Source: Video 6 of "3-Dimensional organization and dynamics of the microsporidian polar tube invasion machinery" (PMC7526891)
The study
Microsporidia are single-celled intracellular parasites whose spores hold a long, coiled, hollow polar tube (PT), which is fired out and serves as a conduit for infectious cargo (sporoplasm) into a host cell. The authors use serial block-face electron microscopy to map the PT inside dormant spores, and high-speed light microscopy to follow its firing in vitro in three human-infecting species.

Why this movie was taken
It is part of the live-cell description of PT behaviour in Encephalitozoon hellem. Unlabelled spores, grown in Vero cells and purified, are on a poly-L-lysine-coated slide in germination buffer (pH 9.5, with hydrogen peroxide) at 37°C; no host cells are included. Single-panel phase-contrast view, 60x objective, no fluorescent marker; grey levels are optical contrast only. The file opens with a title card. A clock in seconds is printed top left, reading 14.196 s in the last frame; movies in this assay were recorded at 14-50 frames per second. Scale bar 10 µm.

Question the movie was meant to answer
How do the length and shape of the E. hellem PT behave over time, during germination and in the seconds that follow?

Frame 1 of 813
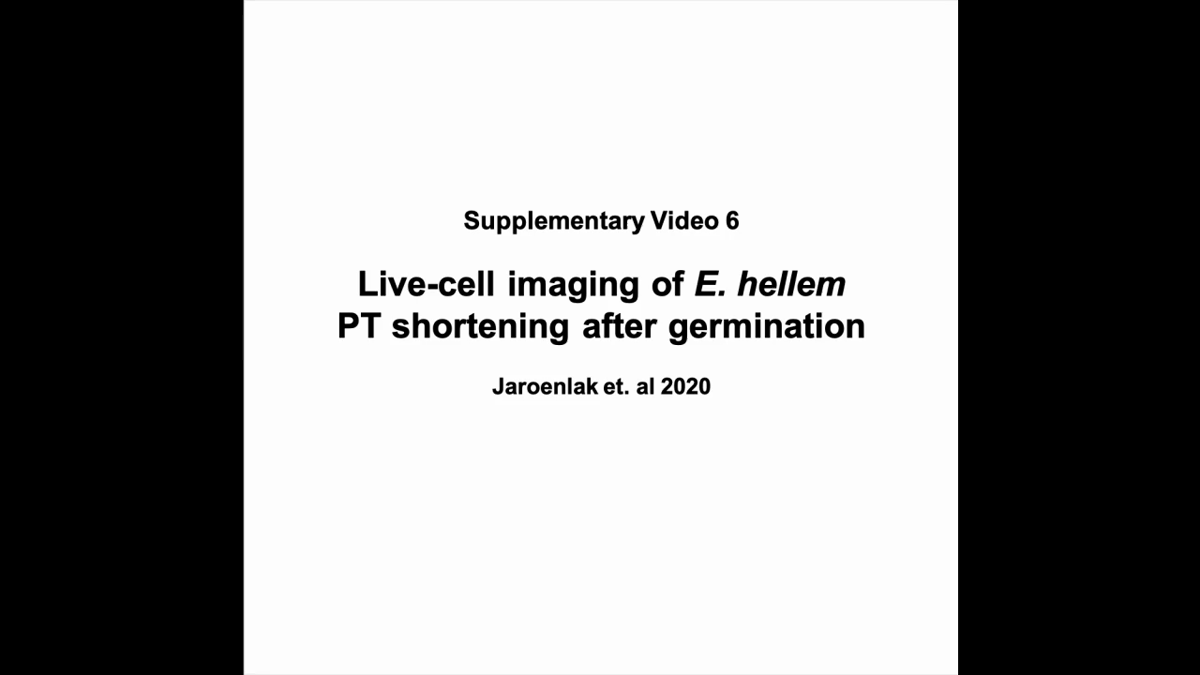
The organism is *Encephalitozoon hellem*, a microsporidian that survives outside its host as a small, thick-walled spore. Inside each dormant spore, the polar tube (PT) is anchored at the apical end and wound into coils around the sporoplasm, the infectious cell contents, with a vacuole toward the posterior. In microsporidia generally, a germination trigger is thought to bring in water and raise internal pressure until the wall gives way at its thin apex. The PT then fires, probably by turning inside out like a glove finger, within about a second or two. It becomes a hollow conduit many times the spore's length, and the sporoplasm must squeeze through it to reach a host cell.

Here alkaline buffer with peroxide at 37°C supplies the trigger and no host cell is present, so any change in the tube must come from the spore, the PT and its cargo, or their contact with fluid and glass. The test is whether a fired PT keeps its length and shape or remodels afterwards. The title announces shortening, which would suggest a flexible or elastic tube rather than a rigid needle.

This frame is only the title card, so no spore is visible yet and the state of the spores, dormant or germinating, cannot be judged.

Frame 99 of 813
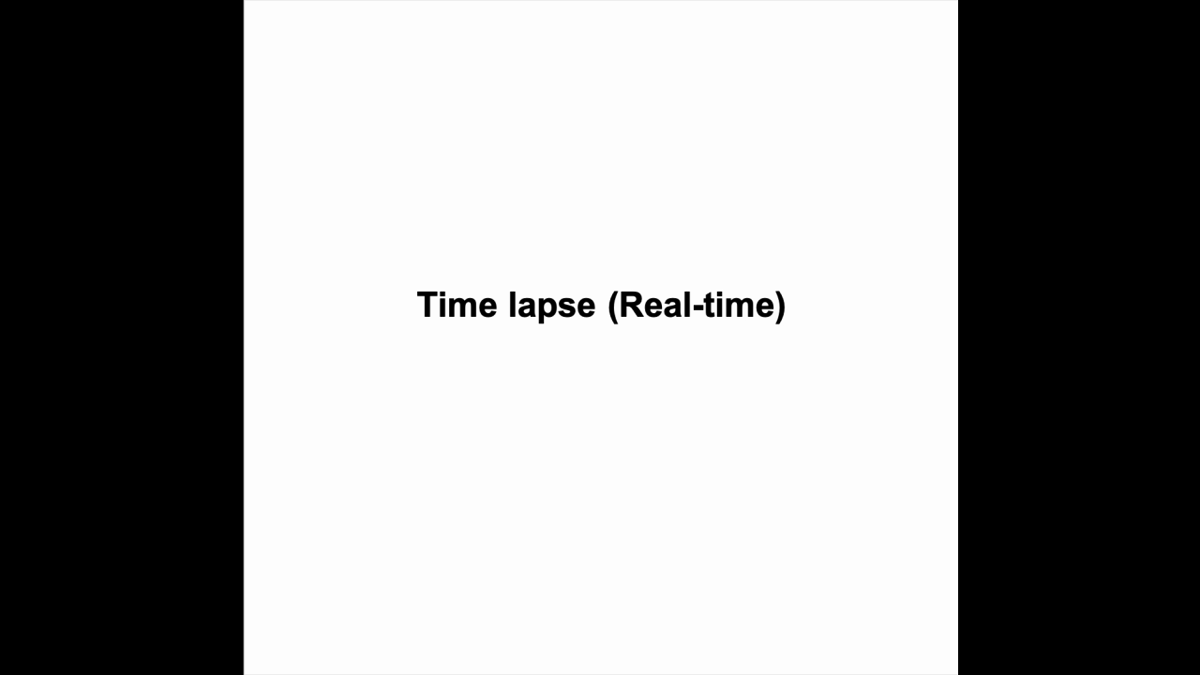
No spore or polar tube has appeared yet: a second card, announcing real-time playback, has replaced the title, so the organism's state is still unknown and nothing here supports or weakens the earlier expectations.

The card does matter for reading what follows, because it means the speed on screen should be the tube's own speed. PT firing in microsporidia is a pressure-driven event lasting around a second or two, so it should look abrupt, whereas any later shortening can be timed directly against it. That comparison is informative: a quick recoil straight after firing would suggest elastic stress released as pressure falls, while a slower shortening over several seconds would fit gradual relaxation of the tube wall or a change linked to cargo leaving. These remain guesses until a fired tube is visible.

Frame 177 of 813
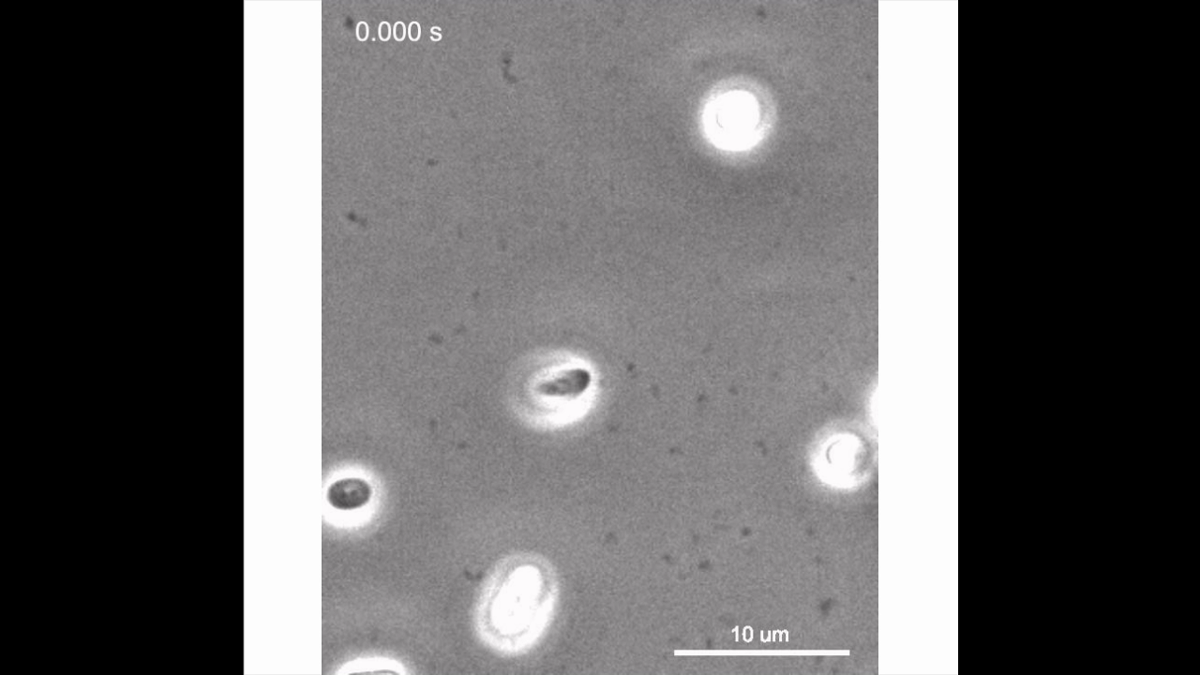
The spores are now in view, and none has a visible polar tube at clock zero, so this is the baseline before any firing that can be seen here. Each spore is a compact oval; the darker one at the left edge is about 2.5 µm long, typical of *E. hellem*. If it is still loaded, its PT must be packed in coils, which phase contrast does not resolve.

The spores differ in appearance: several are intensely bright, while the left-hand spore and part of the central one are dark. In microsporidia, intact spores are usually refractile, and discharged ones turn dark as their dense contents leave, so some may already be spent. Tilt and focus could produce the same difference, so brightness alone does not settle which are dormant.

Clock zero probably marks the start of the clip rather than the moment of triggering: spores may already be swelling internally without showing it. A PT appearing from one of them would decide which was primed.

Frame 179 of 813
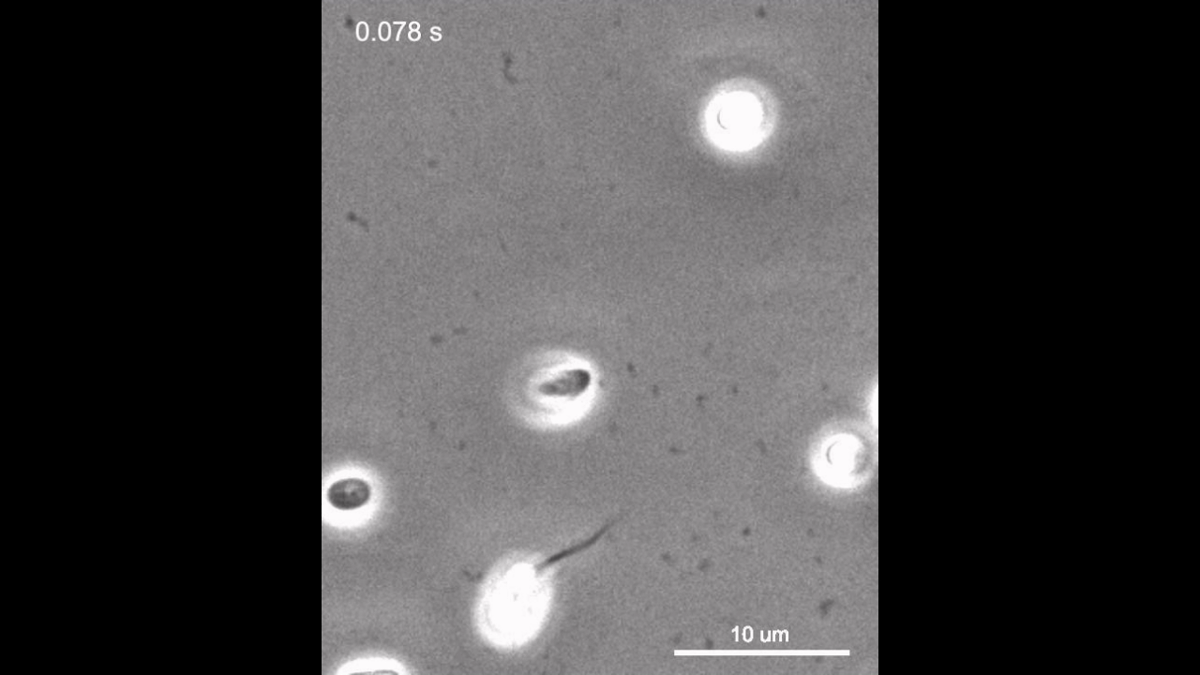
One of the bright, refractile spores near the bottom has germinated: its apical end has opened and the PT is firing. No tube was visible at clock zero, yet by 0.078 s about 6 µm extends from the spore, more than twice the length of the dark spore at the left edge. That implies an average of at least 75 µm/s, far too fast for growth by assembly. It fits a preformed, coiled tube driven out by stored pressure, probably everting at its tip, though eversion itself cannot be seen here. The length is a minimum, because the distal end fades, through defocus or rapid movement.

The PT already bends gently, so it is not behaving as a straight, rigid needle even while emerging. The spore body stays bright, suggesting most of its contents are still inside and tube extension precedes bulk cargo exit. The neighbouring spores show no tube despite sharing the same buffer, so the moment of firing is set spore by spore.

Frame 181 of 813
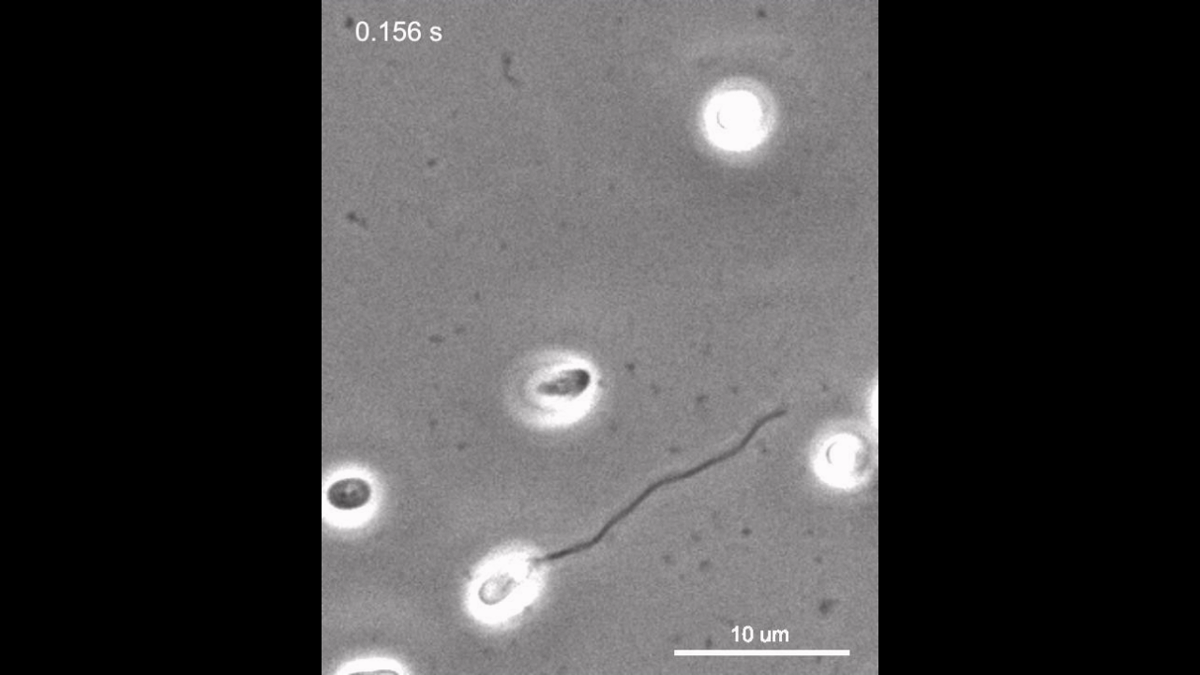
The germinating spore is still driving out its PT and speeding up. Between 0.078 and 0.156 s the tube lengthens from about 6 to 17 µm, roughly seven times the length of the dark spore at the left edge. That averages about 150 µm/s, at least twice the earlier mean.

The proximal bend stays in nearly the same place, within about 0.1 µm, while new tube appears beyond it. This is what tip eversion predicts, since tube already outside need not slide forward, though the everting tip is not resolved. The tube follows a wavy path, probably because the tip meets fluid drag or because it keeps curvature from its coils.

The spore body shifts by about a micrometre and turns by roughly 15°, perhaps from recoil. A rounded outline now shows toward its rear: an expanding posterior vacuole is possible, but the tilt could also reveal it, and cargo exit is not shown. The neighbouring spores have not fired.

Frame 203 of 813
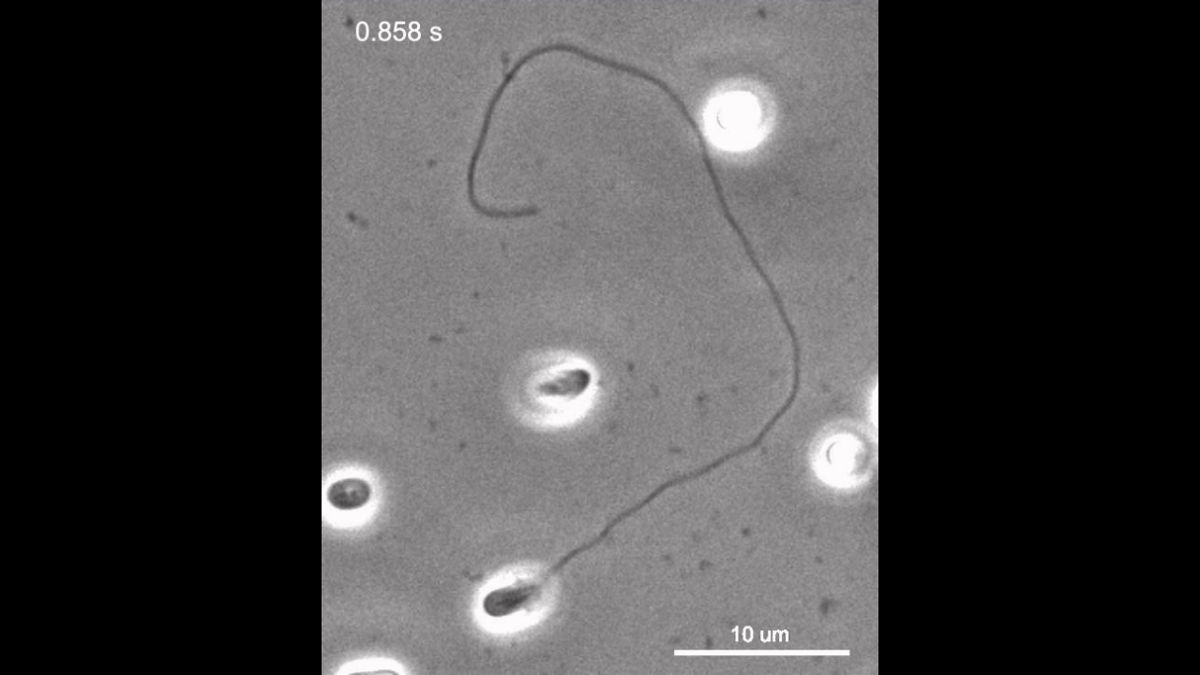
The PT is still firing but slowing: it lengthens from about 17 µm to nearly 60 µm by 0.858 s, more than 20 times the length of the dark spore at the left edge. It is fastest right after the last frame, at roughly 180 µm/s up to 0.195 s. Speed then drops to about 75 µm/s, holds near 55-60 µm/s until 0.66 s, and falls to about 25 µm/s at the end. Dropping pressure, growing drag in a longer tube, or both could explain the slowing.

Older segments shift only slightly, typically 0.15 µm, while the tip passes a neighbouring spore and hooks back, strengthening the case for tip eversion. The tube is flexible enough to turn sharply.

The spore progressively loses its bright refractility, with the posterior darkening first. Dense contents are probably leaving or being diluted by water. The proximal tube loses about a third of its contrast without visibly thinning, perhaps as uneverted tube moves out of it; cargo itself is not visible. The fired spore now resembles the dark central one, supporting the idea that the latter was already spent. No shortening has occurred yet.

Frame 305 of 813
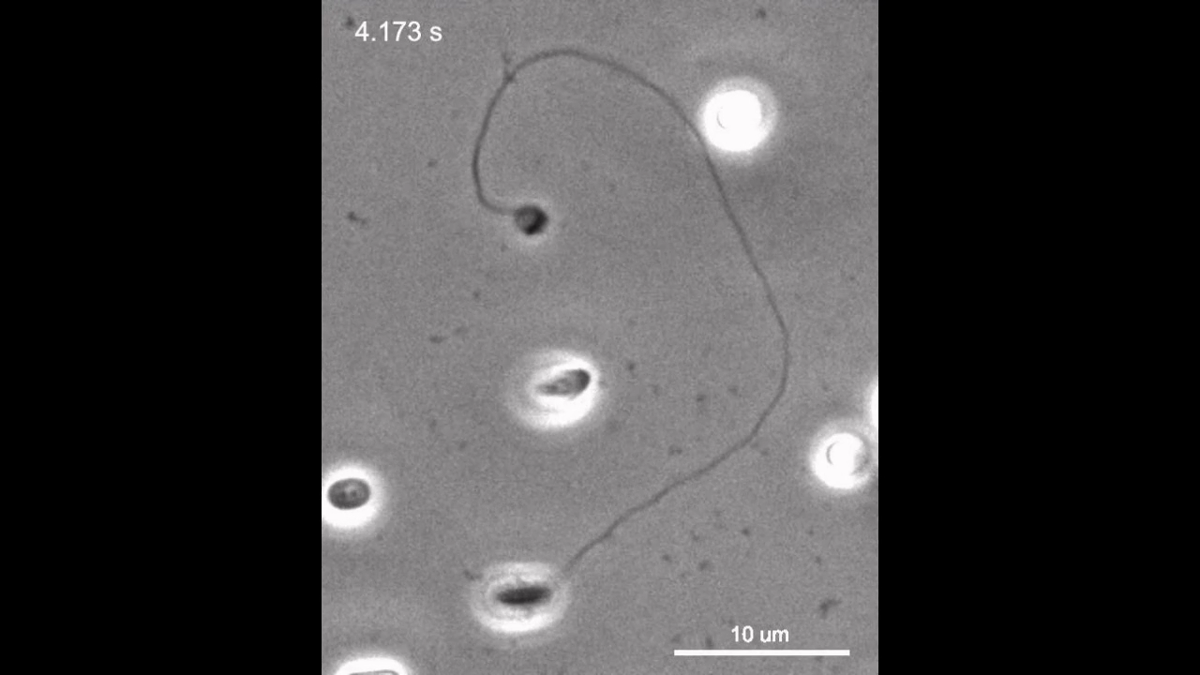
The PT reaches full length, delivers its cargo and recoils. By 0.975 s the tip has almost stopped at about 60.5 µm, after curling into a small terminal hook. One or two camera frames later, at 1.053 s, a dark body 1.3 µm across, almost certainly the sporoplasm, sits at the tip and the hook is gone. By 1.131 s the visible tube is only about 56 µm. Roughly 1 µm of that loss is in the stretch still exposed, whose bends cut inward by up to 0.6 µm; the rest was pulled in or is covered by the sporoplasm. In *Vairimorpha necatrix* too, the tube shortens once cargo emerges (PMC10931468). Shortening then nearly stops, with under 1 µm more lost by 4.173 s.

The distal PT pales abruptly at emergence, as expected if cargo left its lumen, then partly regains contrast. The sporoplasm, after squeezing through a far narrower tube, rounds up and grows to about 1.8 µm by 2.5-4.2 s. From about 1.8 s it is paler on the tube side and darker on the far side. It stays attached.

The spore darkens throughout, then between about 2.7 and 2.8 s its dark profile narrows while the bright surround spreads. The light, emptied shell is probably lifting or tilting out of focus; buckling is less likely. The neighbouring spores do not change, which argues against a focus shift.

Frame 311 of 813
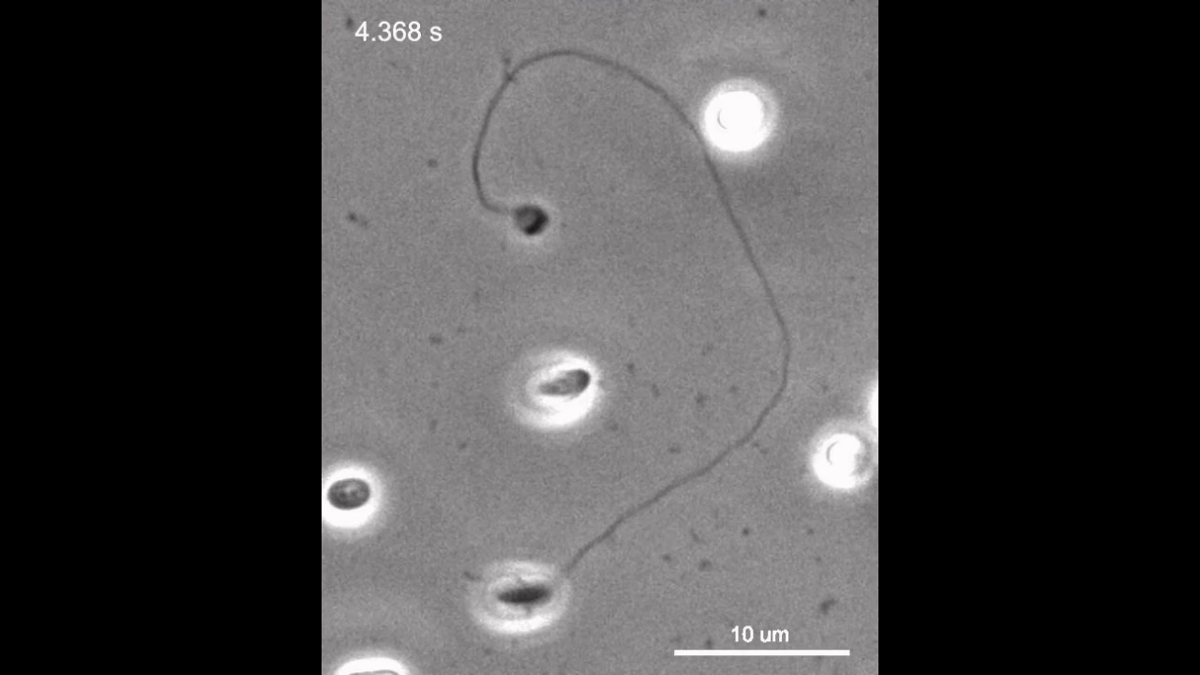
The PT and its cargo are essentially unchanged over this 0.2 s: the sporoplasm stays at the tip, the tube lies within about 0.1 µm of its earlier path, and the emptied spore keeps its narrow dark profile. Only tiny ripples in the proximal tube come and go, probably thermal motion of a flexible tube not tightly stuck to the glass along that stretch.

The pause is informative. Even at the slowed speed of its last extension, the tube would have added 1-2 µm in this time, so the pressure-driven phase is clearly over. The quick recoil that came with cargo emergence is over too. Any shortening now under way is too slow to detect here, which fits gradual relaxation or remodelling of the tube wall, although attachment of the sporoplasm or spore to the coated glass could also be holding the tube out.

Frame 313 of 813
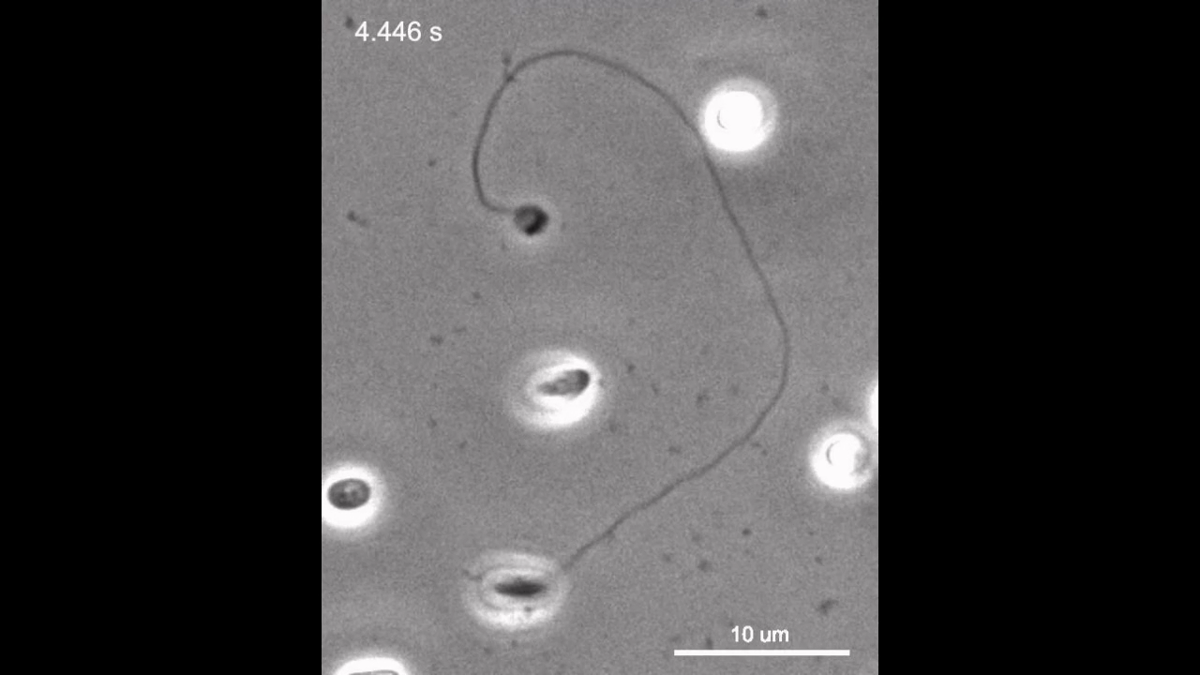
The emptied spore shifts in one step while the PT and its cargo hold still. Its dark body moves about 0.4 µm within 0.08 s and turns by roughly 5°. The end farther from the tube swings about twice as far as the near end, so the spore seems to turn about its apical attachment to the PT. Neighbouring spores stay put, ruling out stage drift.

The spore moves mostly sideways to the line of its tube, not along it, so this is not clear evidence that a shortening PT is reeling it in. A loosely held, lightened shell jostled by thermal motion or fluid is one guess; a weak contact with the glass giving way, perhaps under tension at the tube base, is another. The dark profile shrinks further and the bright surround changes shape as it turns, making lifting, tilt or rolling a stronger explanation for the earlier narrowing, though buckling is not excluded.

The spore is therefore not firmly glued down, which weakens the idea that its adhesion holds the tube out. The sporoplasm and distal bends are unchanged, and shortening remains undetectable.

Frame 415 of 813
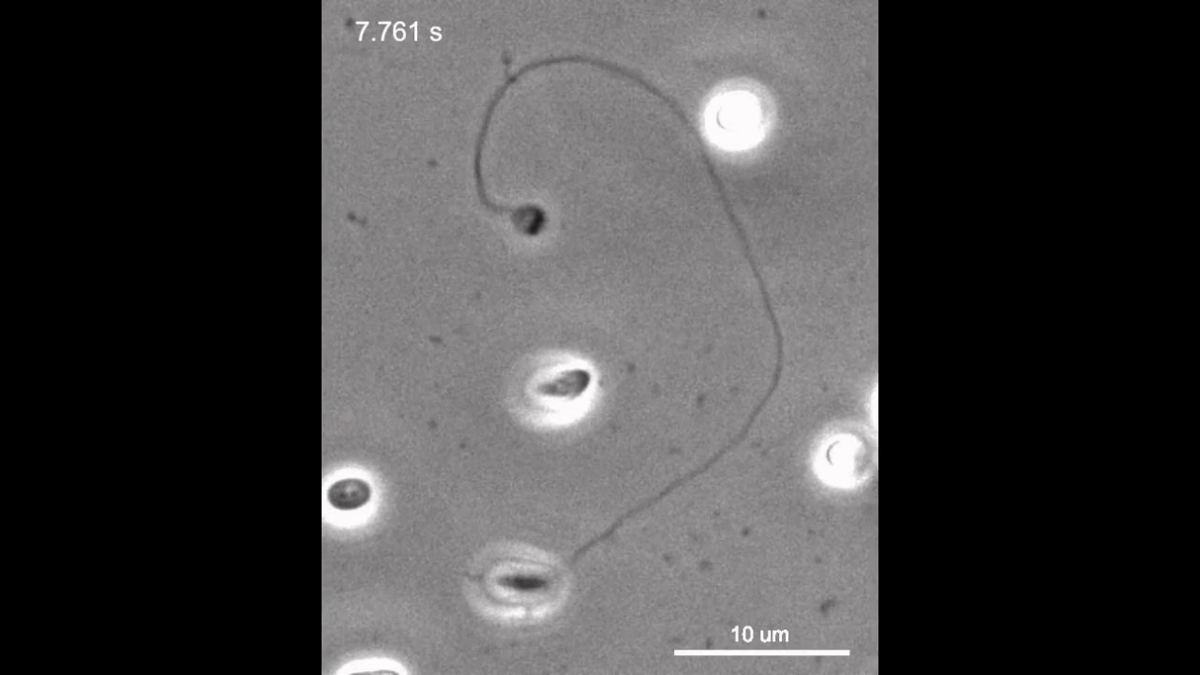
The PT is now slowly shortening, most plausibly by relaxation or remodelling of its wall. Its two large free bends, the one beyond the fired spore and the distal arch, each move inward by about 0.4 µm, cutting their corners as a tube under tension should. The traced length falls by roughly 1.5 µm, from about 55.5 to 54 µm, in 3.3 s, though the spore's halo blurs the proximal end. That is at least 100 times slower than most of the firing and accumulates gradually, unlike the quick recoil when the cargo emerged.

The emptied spore shifts about 0.4 µm toward the side where its tube leads, whereas its neighbours stay still. Unlike the earlier sudden sideways step, this fits a weak pull from the PT. The sporoplasm hardly moves, so it is probably anchored to the glass, and the tube also stays nearly fixed beside the neighbouring spore and at a small attached particle, suggesting contact points there. The sporoplasm remains at the tip, so shortening proceeds without visible cargo release.

